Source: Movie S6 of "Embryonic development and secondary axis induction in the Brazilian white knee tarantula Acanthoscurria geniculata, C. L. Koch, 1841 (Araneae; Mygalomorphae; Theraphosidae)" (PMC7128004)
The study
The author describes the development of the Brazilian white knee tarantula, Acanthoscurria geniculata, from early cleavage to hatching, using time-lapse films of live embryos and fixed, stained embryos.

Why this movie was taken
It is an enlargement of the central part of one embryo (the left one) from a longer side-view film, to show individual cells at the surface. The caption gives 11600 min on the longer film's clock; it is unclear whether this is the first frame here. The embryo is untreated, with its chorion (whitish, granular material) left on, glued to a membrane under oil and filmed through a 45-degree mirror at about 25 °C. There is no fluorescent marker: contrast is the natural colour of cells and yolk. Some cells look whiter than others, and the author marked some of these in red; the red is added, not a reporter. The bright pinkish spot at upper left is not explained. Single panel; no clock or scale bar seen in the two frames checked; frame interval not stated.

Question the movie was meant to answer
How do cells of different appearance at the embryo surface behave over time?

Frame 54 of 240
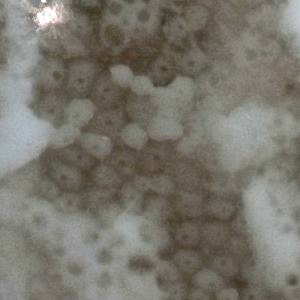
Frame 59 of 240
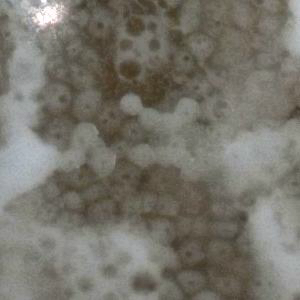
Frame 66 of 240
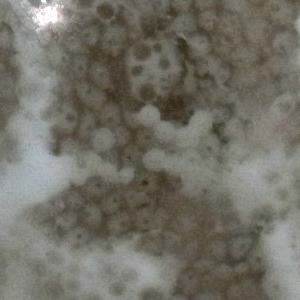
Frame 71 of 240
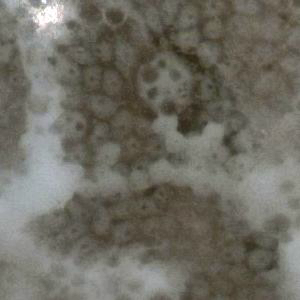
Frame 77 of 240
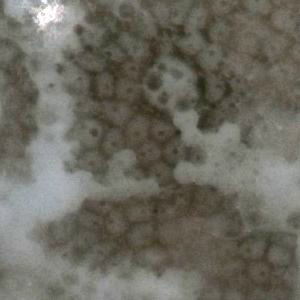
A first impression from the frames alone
An apparent opening in the surface layer closes, leaving a ring and strand joined to white cells. The patch enters with a sharp outline and several dark round bodies in pale material. It turns and lags, its lower rim meets the uppermost white cell (69-82), it narrows to an oval with fewer, larger bodies, and by 87-89 is a small ring continuous with the white strand. This could be a gap in the surface layer being closed by surrounding cells. Alternatively it is one patch of white cytoplasm holding yolk bodies that is drawn out by, or fuses visually with, the white cells. The drop in body number also raises the possibility of yolk bodies merging. None of this is described in the background.

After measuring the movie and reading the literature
Spotted patch is probably a yolk-filled cell
In one tarantula embryo, a pale spotted patch is probably one large surface cell carrying balls of yolk, which parted into two bodies and came back together before this clip begins and in the clip tightens and breaks into smaller pieces, so it does not look like a hole being closed.

No nuclear or membrane label exists in this film, so what follows concerns one pale patch in one embryo, and its cell biology is inferred. The first reader suggested a hole in the surface layer being closed. The patch, its contact with the top white cell and its change to an oval, then a ring and a strand, are in the pixels. A hole is not supported.

Movie S6 is a twofold enlargement of Movie S1 at one frame per 20 minutes, with its first 50 frames frozen. Frames 54-89 cover about 11,660-12,360 min, before the cumulus appears in that embryo.

S1 shows where the patch came from. At about 10,200-10,800 min a pale body with several dark yolk bodies sits among ordinary surface cells. It whitens at 10,860 min and parts. At 10,980-11,180 min two spotted bodies lie side by side, with a dark line between them (93-98 grey at 11,020-11,180 min, about 121 at either side). By 11,220-11,260 min the line is gone. The joined patch drifts into S6.

There it shrinks by roughly a quarter in an imperfect outline, then goes to pieces within about 80 min. The dark bodies do not dwindle first: about five are seen from frame 62 to 82, and four afterwards, spread over separate pieces. A dark gap opens on its right, as if it tightens and pulls away from its neighbours.

Two results weaken a division reading. Measured in a fixed disc, whitening in S6 is small (115-116 to 125), where the outline had suggested 114 to 138; and an ordinary white cell that divides nearby does not whiten at all. Pale neighbours in S1 also lose and regain their visible seams, so the rejoining may be close contact, not fusion. A contracting energid-free field, the paper's own account of white patches, remains possible.

The likeliest reading is a large yolk-laden surface cell that contracts and breaks up. A failed division is a weaker inference. The nearest result opened, in the house spider, is that some extra-embryonic cells try to divide, fail and fuse again, leaving two nuclei. What may be new is one tarantula case with a later break-up. No independent repeat was found; the automatic survey failed its own control and settles nothing. Fig. 2 shows this embryo without marking the event, and Fig. S4 was not supplied. A live nuclear and membrane label at stages 3-4 would decide.

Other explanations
Opening closed by neighbours (about 5%). For: shrinking, sharp rim. Against: convex pale body; a dark gap opens along its right side (frames 64-82), so it pulls away from neighbours; it parts and rejoins earlier.
Energid-free contracted cortical field, the paper's explanation of white patches (about 20%). For: such fields contract at 9,000-11,000 min by the S1 caption; whitening with contraction fits, and the dividing control cell did not whiten. Against: cell-like outline from about 10,200 min; the S6 break-up falls after that window.
Two separate cells that part, press together and part again, never fusing (about 25%, compatible with the yolk-laden cell reading). For: seams between pale cells can vanish and return. Against: the line of about 25 grey levels vanishes and no seam is seen from 11,260 to about 12,220 min.
Fusion with the white cells (about 15%, not exclusive). For: border with the top white cell is lost at frames 80-84; a yolk body lies in the strand at 86. Against: pale on pale hides a border; that body may come from the dark area at right.
Yolk bodies merging (about 5%): about five until 82, then spread among pieces.
Tilt or focus (under 5%).

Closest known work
PMC4982120 (opened by keyword passages; Pechmann 2016, Parasteatoda): nearest. Late stage 2 blastoderm cells contain large yolk globules; some extra-embryonic cells tried to divide, failed, and nuclei with their cytoplasm fused again, giving cells with two nuclei. Same: apparent parting and rejoining of a yolk-carrying surface cell. Left as new: one tarantula example, without nuclei shown, and its later break-up into several pieces.
PMC7128004 (opened by passages and figures): contracted white fields and asynchronous division; this patch is not described.
PMC9574639 (opened by keyword passages): review; passages found mention fusing yolk macromeres in pseudoscorpions, a different process; nothing found on rejoining cells in spiders.

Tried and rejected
Automatic area joins patch and white cell after frame 70: rough size only. Outline brightness overstates whitening; replaced by a fixed disc. Body detection misses some bodies and picks up others outside; checked on overlays. Automatic survey failed its positive control at 10,620 and 11,140 min. Right-embryo crop r1 of a check gave no match. A rim cable cannot be tested without a marker. Searches on failed division in yolk cells gave nothing closer than PMC4982120.

